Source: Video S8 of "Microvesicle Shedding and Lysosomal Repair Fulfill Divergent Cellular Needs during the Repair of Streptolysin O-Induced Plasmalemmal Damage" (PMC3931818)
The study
The authors expose cultured human cells (HEK 293 and SH-SY5Y) to streptolysin O (SLO), a bacterial toxin that forms pores in the plasma membrane, and ask how cells deal with the damage and what decides which repair route they use.

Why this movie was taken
It is one of several live examples of how individual cells respond to SLO. HEK 293 cells transiently express annexin A1-YFP (shown in yellow), a protein that binds membrane phospholipids when intracellular calcium is raised. At resting calcium it is cytoplasmic; movement to the plasma membrane reports calcium entry, return to the cytoplasm reports restored calcium, and permanent translocation is used as the read-out of lysis. Single-panel laser scanning confocal time-lapse, 63x oil lens, 25°C, calcium-containing buffer. Two of the cells, one upper and one lower, are connected by long cytoplasmic protrusions. The movie spans 844 s (about 6 s per distinct frame); the time since SLO addition is not stated. No scale bar in the frames.

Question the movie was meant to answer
After SLO exposure, where and when does annexin A1 change location in the connected cells, and what happens to the cells and their protrusions?

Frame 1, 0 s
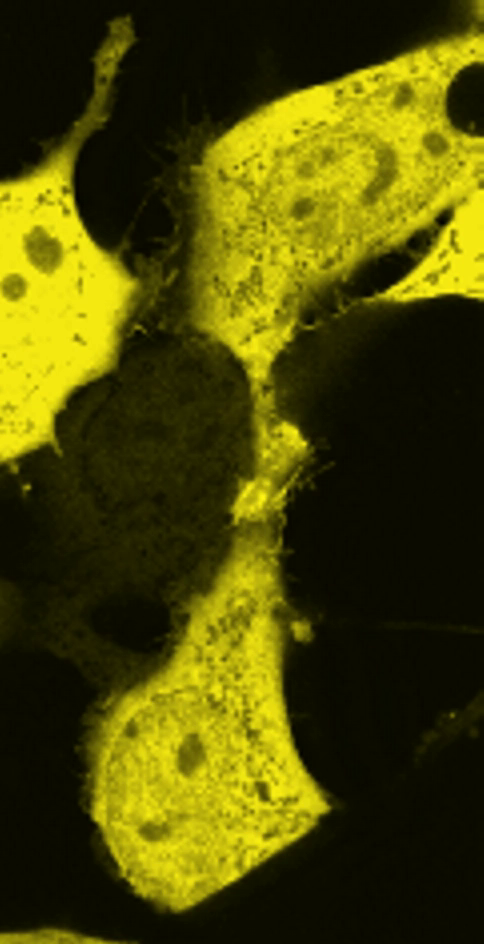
These HEK 293 cells are still holding their calcium low: annexin A1-YFP fills the cytoplasm and much of the nuclear interior, sparing the nucleoli and many small organelles, with no continuous rim at the plasma membrane. Normally, pumps and an intact membrane keep cytosolic calcium around 100 nM against millimolar calcium outside. SLO binds membrane cholesterol and assembles into large pores that let calcium rush in; annexin A1 then binds acidic phospholipids such as phosphatidylserine on the inner leaflet. Annexin A1 needs a fairly large calcium rise in other cell work, so its diffuse state rules out massive entry but not small leaks or pores already inserted.

The upper and lower cells stretch toward each other, and their protrusions meet in a narrow, irregular bridge with brighter lumps and fine filopodia-like spikes. Those lumps could be thicker cytoplasm or some local membrane-bound annexin; one frame cannot separate them, nor show whether the cytoplasm is continuous between the cells. Such a thin process has much membrane for little volume, so a few pores could probably raise calcium there first. The movie can test whether damage stays confined to it or reaches the cell bodies. The neighbours differ widely in brightness, as expected from transient expression, and the dim cell beside the bridge will report weakly.

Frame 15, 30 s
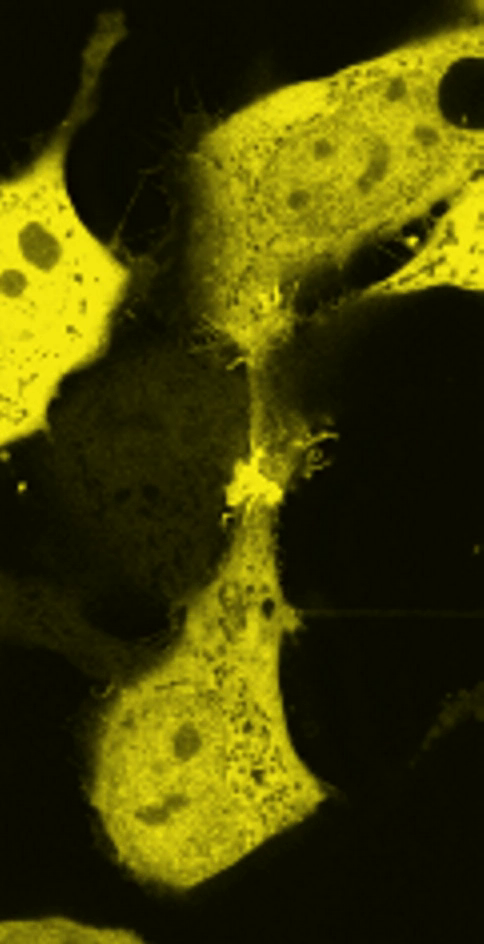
The connected cells are now letting calcium in, mainly at their bridge, and annexin A1 responds there while both cell bodies still hold calcium low enough to keep it diffuse. The lump at the lower end of the bridge brightens by about 11 s, with sharply outlined spikes on the adjoining flap; by 25-30 s, spikes at the base of the upper protrusion label too. Meanwhile the flap loses about half its diffuse signal, and the bridge's cytoplasm dims by about a quarter and narrows to a strand, against only about a tenth in the lower body, as bleaching would cause. Dimming beside brightening membrane suggests that annexin is leaving the cytosol for membrane, so thickness alone no longer explains the lump. Slow focus drift may add to the narrowing, because the upper cell's far margin fades as well.

The spread toward the upper body probably follows calcium diffusing inward, slowed by buffers and pumps, though later pores at the base would look similar. Annexin could be helping to close off the damaged neck, but a seal is not shown. In the lower cell's neck, dark organelle profiles become rounder, possibly swelling under calcium or osmotic stress. A knob on the right-hand neighbour's process brightens from about 11 s and its process cytoplasm starts to dim by 30 s, so local entry is not unique to this pair.

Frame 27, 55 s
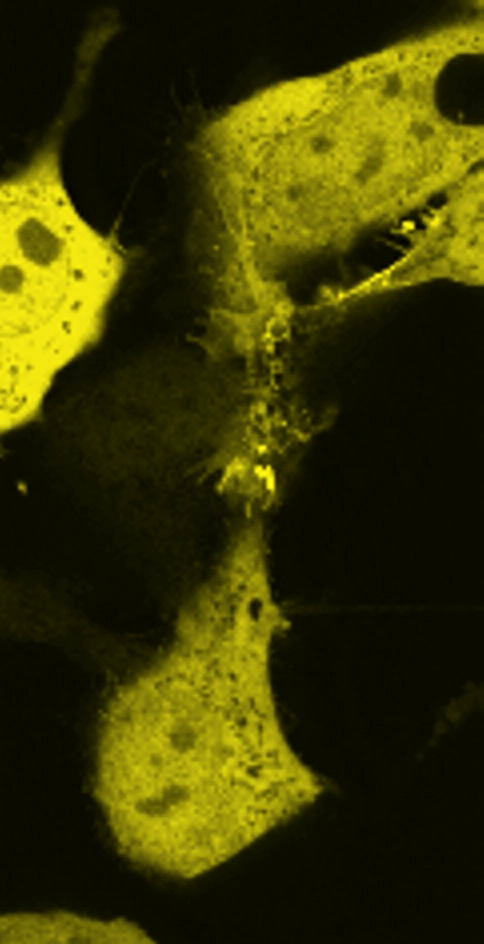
The damaged bridge is breaking up into vesicles, while both connected cells still hold calcium low in their bodies. Its continuous cytoplasmic strand becomes beaded at about 42 s, and by 51-55 s is largely replaced by a chain of small annexin-rimmed rings with dim interiors. This pattern fits membrane binding after calcium entry. The process has probably vesiculated as calcium weakens its cortical cytoskeleton, though annexin-coated swollen organelles could look similar.

The lower lump splits into dense membrane clumps, and the lower cell's diffuse cytoplasm now tapers to an end just below them. The cell bodies' lack of a continuous annexin rim suggests that calcium is being cleared or blocked at the necks. Annexin-bound membrane may be forming a barrier there, but a focus shift could exaggerate the gap.

The right-hand neighbour now labels strongly along its process edge facing the upper cell as its nearby cytoplasm dims, so its local calcium entry is growing.

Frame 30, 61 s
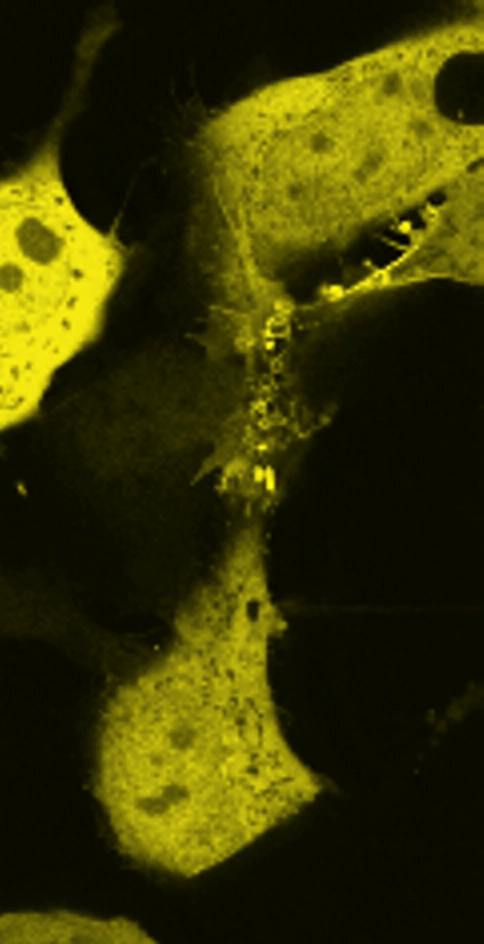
The right-hand neighbour is now losing calcium control beyond its process tip, while the connected cells still contain the problem at their bridge. Its annexin A1 brightens further along the edge facing the upper cell, in a swelling at the process tip and in a new knobbed spike, and begins to outline the opposite edge too. Its diffuse signal has been falling first in the process and then, from about 42 s, back toward the body, where roughly half is gone by now, while the lower cell's body has lost only a few per cent over the same steps. Annexin is therefore being drawn from a larger cytosolic pool, probably as calcium spreads inward or new pores open. The knobs could be small blebs or membrane about to be shed, but no release is visible.

The upper cell's body stays diffuse just across the narrow gap, so calcium is rising cell by cell rather than in a shared compartment. At the base of its protrusion, the annexin-rimmed rings become brighter and sharper, showing that membrane there remains exposed to high calcium. The lower cell's body is unchanged, still ending short of the labelled clumps, which is consistent with, but does not prove, a barrier at its neck.

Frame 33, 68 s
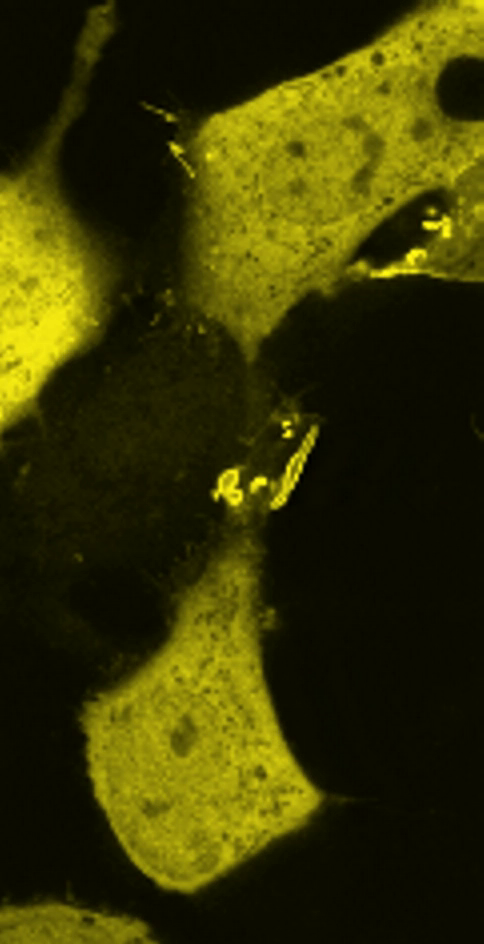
Both connected cells are still keeping calcium low in their bodies, now seen in what is probably a different optical slice, because even the undamaged left-hand cell changes its nuclear and organelle profiles in one step. Annexin A1 stays diffuse in this second slice too, which strengthens the case that calcium entry is confined to the bridge.

The upper cell's cytoplasm now tapers to a point with only a faint trail beyond, and the lower cell still stops short of strongly labelled membrane. That membrane appears as folded clumps and a pair of parallel lines, probably the two sides of a collapsed tube or sheet whose annexin has nearly all bound. The bridge may be separating from both bodies, but the vanished ring chain could simply lie out of plane, so neither retraction nor sealing is established.

Small spikes at the upper cell's far corner also label strongly, suggesting that calcium is entering fine processes away from the bridge. The right-hand neighbour keeps annexin on its process edge.

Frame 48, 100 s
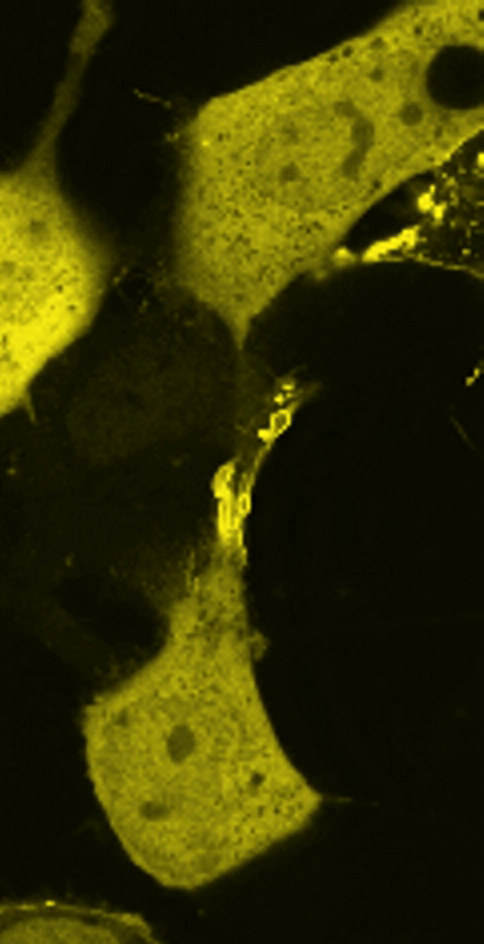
The right-hand neighbour has now lost calcium control throughout its visible cytoplasm, while both connected cells still hold theirs. Its diffuse annexin A1, already about half gone, falls further between 68 and 80 s and reaches a floor by about 100 s, leaving the plasma membrane and scattered internal puncta labelled, probably endosomes or other acidic-lipid organelles. There is no return to the cytoplasm, so calcium has probably stayed high, but lysis versus delayed recovery is undecided. The upper cell, directly alongside, stays diffuse.

The cell at the lower left follows: from about 89 s it gains a spot and then a continuous annexin rim as its underlying cytoplasm dims, showing that entry occurs at different times in different cells.

In the bridge, the paired membrane lines shorten into a ring by 85 s, and the lower clumps compact lengthwise onto the lower cell's neck. This suggests collapse or retraction toward that cell. The upper cell's tip remains diffuse and apart from the labelled membrane, consistent with a barrier but not proof of sealing.

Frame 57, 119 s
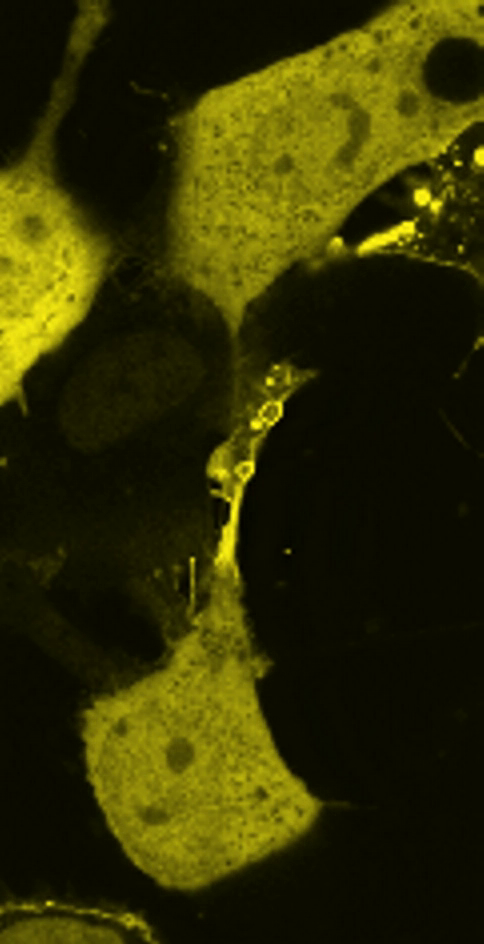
The connected cells still hold calcium low in their bodies while their damaged bridge remodels further. The paired membrane sheets above the lower cell's neck draw together into a single narrow, annexin-labelled strand. A gap opens beside the strand, beneath a side clump, from 112 s, and the rings above become rounder. This probably reflects cortical weakening, with membrane tension pulling collapsed tubes into cords and vesicles. The clumps are thinning and lengthening again, so my earlier suggestion of collapse toward the lower cell is weakened. A faint thread still trails from the upper cell's tapering tip toward the bridge, so complete separation is not shown.

A fine spike beside the lower neck labels more strongly, suggesting calcium entry there without spread into the body. The right-hand neighbour keeps annexin on membranes and puncta, and the lower-left cell keeps its rim; neither recovers. The dim cell's nucleus stands out more clearly from its cytoplasm, possibly through cytoplasmic annexin depletion, though focus could do this too.

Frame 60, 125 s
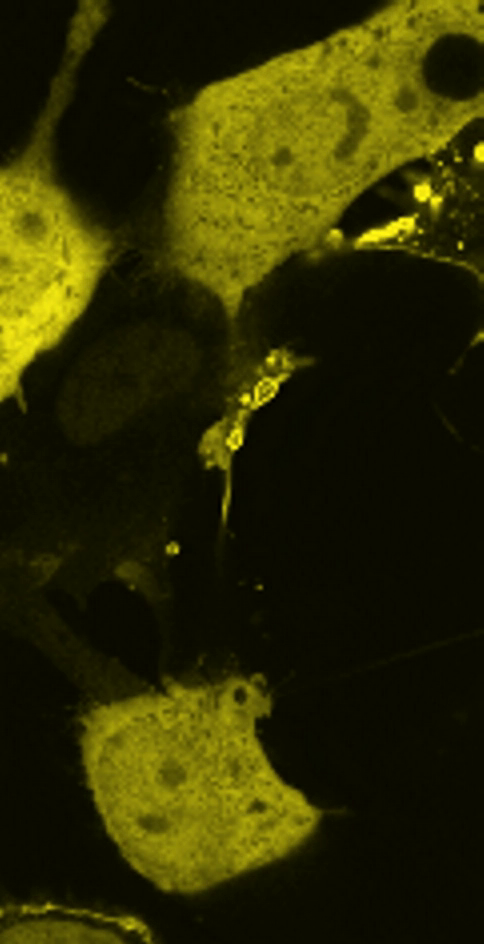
The lower cell has torn away from the bulk of the bridge, and its body still holds calcium low just after the break. Within one 6 s scan step its tapered neck is drawn back into a blunt, ragged edge, while the labelled membrane shifts toward the upper cell, trailing a thin thread that fades into the gap. Opposite recoil suggests the bridge was under tension and gave way near the junction between annexin-loaded membrane and diffuse cytoplasm, probably where its cortex was weakest. The dim cell's flank, which bordered the bridge, pulls back in the same step, so that cell probably shared the tension. The upper cell's nuclear profiles barely change, so a focus shift is unlikely to explain this. The trailing thread means that a fine connection could remain.

The lower cell's annexin A1 stays diffuse, with only small labelled protrusions and a rounded profile around a dark vacuole at the torn edge. The neck was probably closed before or as it broke, strengthening the case for a barrier. The fine spike beside the neck is gone and a small round labelled body now lies in the widened gap near the dim cell's edge, possibly its vesiculated remnant.

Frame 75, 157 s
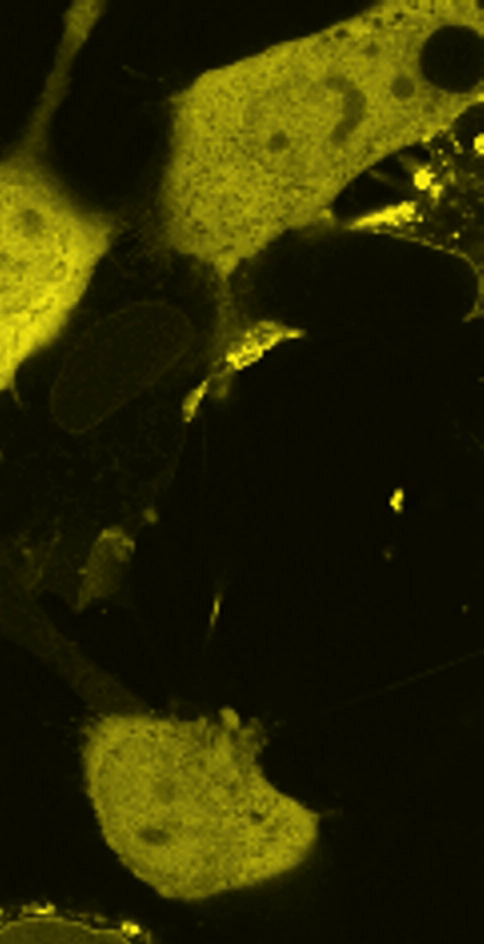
The severed bridge is settling onto the upper cell's side as a compact, annexin-loaded remnant, and both cells' bodies still hold calcium low. The rings crowd into one dense patch that moves toward the upper cell, while that cell's tip blunts to a small knob linked to the patch only by a faint trail. Relaxing tension probably collapses the vesiculated membrane; fusion between rings is possible but unresolved.

The trailing thread's bright stretch separates from the remnant by about 137 s, glides toward the lower cell and comes to rest just short of it by 150-157 s. It holds its angle rather than drifting off, and faint straight threads hang from the remnant toward it by about 150 s, so fine elastic tethers probably still join the two cells. Other annexin-bearing particles appear and vanish between scans, as drifting shed membrane would. The small round body moves up with the dim cell's retreating edge instead, so it is probably attached there. The lower cell's torn edge draws back and loses its vacuole profile, leaving small blebs without a spreading rim, which favours a closed neck.

The dim cell's nuclear envelope becomes outlined at 157 s, and an edge flap brightens from about 144 s, so calcium is probably entering there too.

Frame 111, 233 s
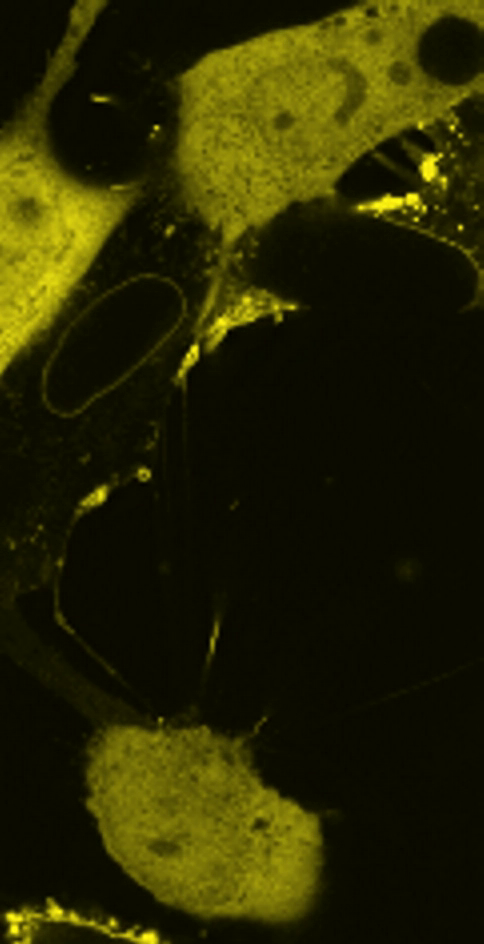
The dim cell has now lost calcium control throughout, while both connected cells still hold theirs. Between 157 and 170 s its nucleoplasm empties of annexin A1 and its nuclear envelope becomes sharply outlined, so calcium has probably risen inside the nucleus too. Its edge flap follows by 182 s, reduced to a labelled rim that persists to 233 s. Permanent translocation would mean lysis, and some annexin may also leak out through SLO pores. The lower-left cell likewise has lost its residual interior signal by about 170 s.

The lower cell's blebs flatten into its torn edge and its concave side fills out, without a spreading rim; its cortex is probably recovering behind a closed neck. One labelled spike appears there from about 185 s.

The faint threads from the remnant lengthen toward the lower cell, others run from the dim cell's edge, and the bright streak stays parked just short of the lower cell. A shed fragment would drift away, so this supports residual tethers and an incomplete separation. From about 200 s a diffuse strand links the upper cell's tip to the remnant, through cytoplasmic re-entry or a shift into focus; its body stays diffuse.

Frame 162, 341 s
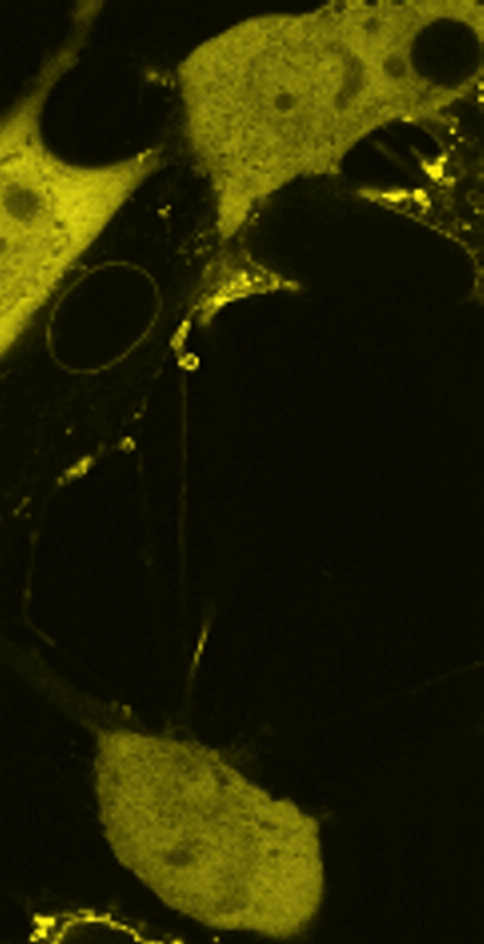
The upper cell has just met a second calcium entry at its protrusion's base and recovered from it. Within one scan step, at about 245 s, annexin A1 floods a wedge there, which reaches the bridge remnant by about 257 s. At about 270 s, again in one step, the wedge shortens to a blunt stub and the strand is gone; by 305-341 s the stub nearly matches the still-diffuse body. The strand that appeared at about 200 s was therefore probably a real connection, reopening a path to leaky membrane. The cytoplasm on the side of the body nearest the protrusion dims by about 8% while the wedge is bright and largely rebounds at 270 s, while the far side of the body barely changes. This suggests that annexin was borrowed from nearby cytoplasm onto the neck's membrane, then released as a new closure let pumps lower calcium, though some may have been left in the remnant.

The lower cell's labelled spike lengthens and kinks by about 285 s, then disappears, perhaps shed; its torn edge smooths while its body stays diffuse. A ring shows at the remnant's tip at about 289 s, is lost from view, and shows again from about 314 s; it is probably one tethered bleb moving through the optical slice, beside a thread that persists.

The dim cell does not recover: its nucleus shrinks and rounds, consistent with lysis.

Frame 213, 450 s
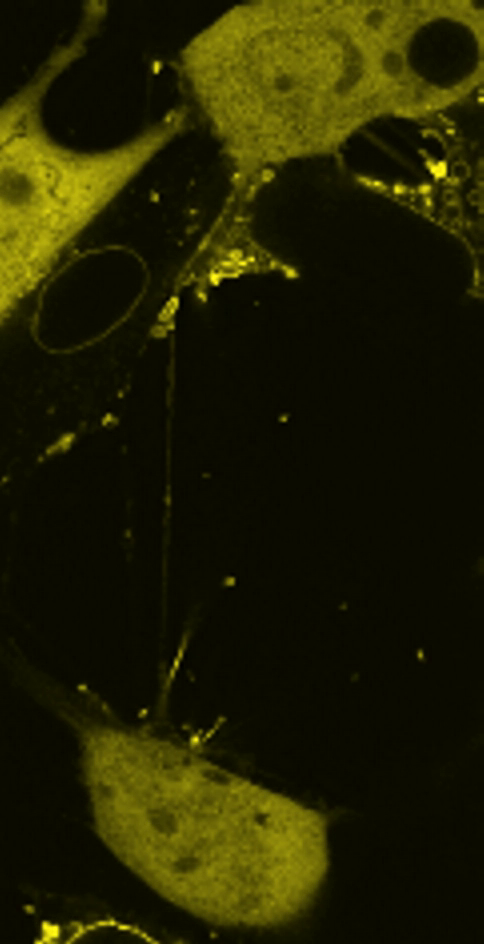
The upper cell is giving up the stub of its protrusion, while its body still holds calcium low. From about 350-365 s, annexin A1 gathers on the stub's flanks, and by about 415 s the stub's diffuse cytoplasm has withdrawn toward the body, leaving a dim compartment with labelled edges and small annexin-rimmed rings. At about 435 s the junction between stub and body suddenly floods with annexin in a single scan, and by 441 s this flare is gone. The nearby body cytoplasm dims by about 8% during it and then partly recovers, while the far side is unchanged, so this was probably a third calcium entry, halted within about 6 s. The fast reversal suggests a barrier that re-forms at the stub's root while pumps clear calcium, although the barrier itself is unseen. My earlier "recovered" therefore holds only temporarily for the stub, although the body never lost control.

The remnant's ring keeps vanishing and reappearing at its lower clump, so it is probably one bleb swinging through the slice, beside a thin, beaded thread. The lower cell stays diffuse, but a labelled spike appears on its torn edge by about 422 s, suggesting fresh local entry. Annexin-bearing particles in the gap are probably shed membrane.

The dim cell's nucleus narrows further, and the right-hand neighbour's internal rings become more prominent, probably swollen organelles; neither recovers, supporting lysis.

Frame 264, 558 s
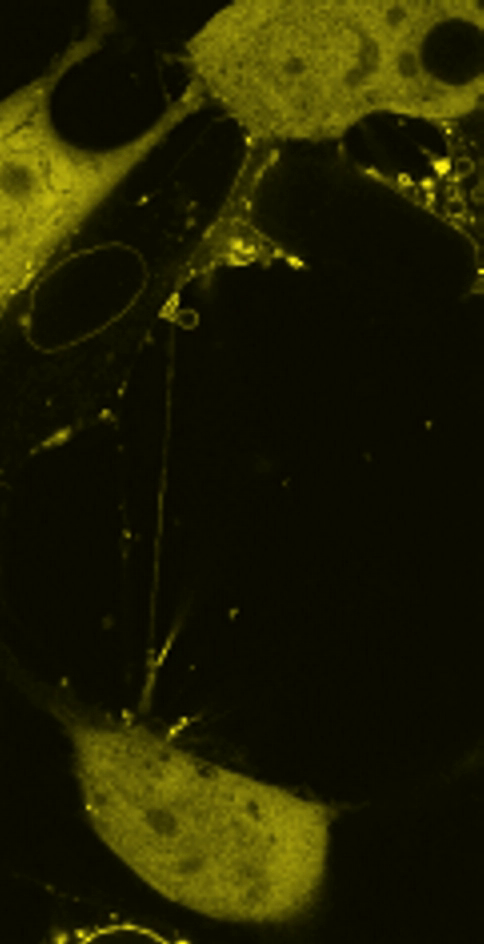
The upper cell is holding its new boundary: for about 100 s it has kept calcium low in its body while the stub beyond stays damaged. Its diffuse cytoplasm draws back further into a blunt edge by 505-558 s, and the stub never refills, unlike after the earlier closure. Annexin A1 lines the stub's left flank as a nearly continuous strand by 486 s, then breaks into beads, so that membrane is probably vesiculating. This supports abandonment of the stub over its repair, though the closure itself is too fine to see.

The remnant's bleb still comes and goes beside its lower clump, as a dim disc or ring on one side until about 530 s and a thin-walled ring on the other by 558 s. It is probably the same tethered bleb swinging through the slice; no release is seen.

The long tether and the bright streak parked near the lower cell since the break now join in a forked foot that tapers onto that cell's edge, strengthening the evidence for continued attachment. A second, fainter beaded thread runs there from the dim cell's edge. The lower cell stays diffuse despite labelled spikes, so entry remains local. The lysed neighbours do not recover.

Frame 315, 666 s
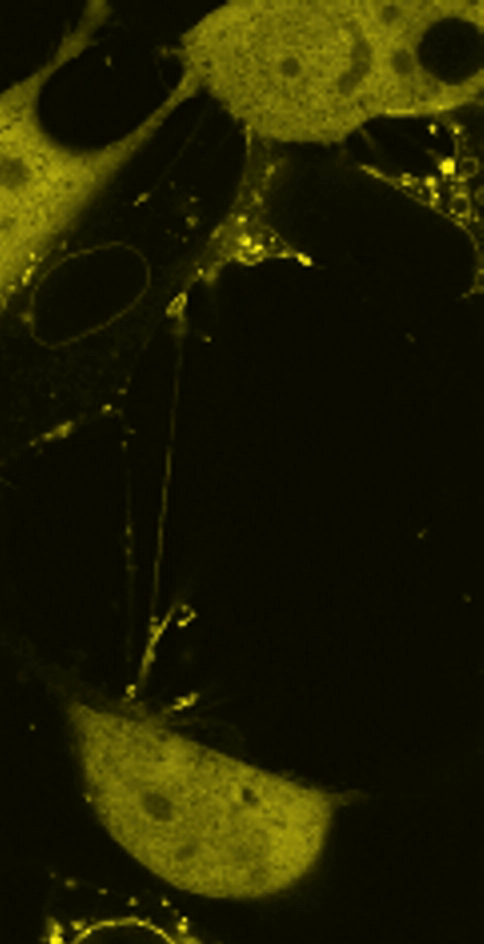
Both connected cells still hold calcium low in their bodies, and the main change is slow movement rather than new injury. The lower cell shifts gradually toward the upper cell and away from the lysed neighbour beneath it, while the remnant barely moves. The persisting tether may be pulling it, though active crawling would look similar. Annexin A1 becomes stronger and more beaded in the tether's foot, so calcium probably remains high there and the membrane is vesiculating, without a rim spreading into the body.

The upper cell keeps its blunt boundary; the stub beyond stays granular and never refills, further supporting abandonment. The remnant's ring turns into a dim, filled disc by 611 s and fades by 666 s, probably as the bleb tilts out of plane or leaks. An annexin-loaded clump beside the tether drifts toward the lower cell between 577 and 630 s, as shed membrane would.

The left-hand neighbour gains labelled puncta along its edge near the dim cell's nucleus, suggesting limited local entry while its cytoplasm stays diffuse.

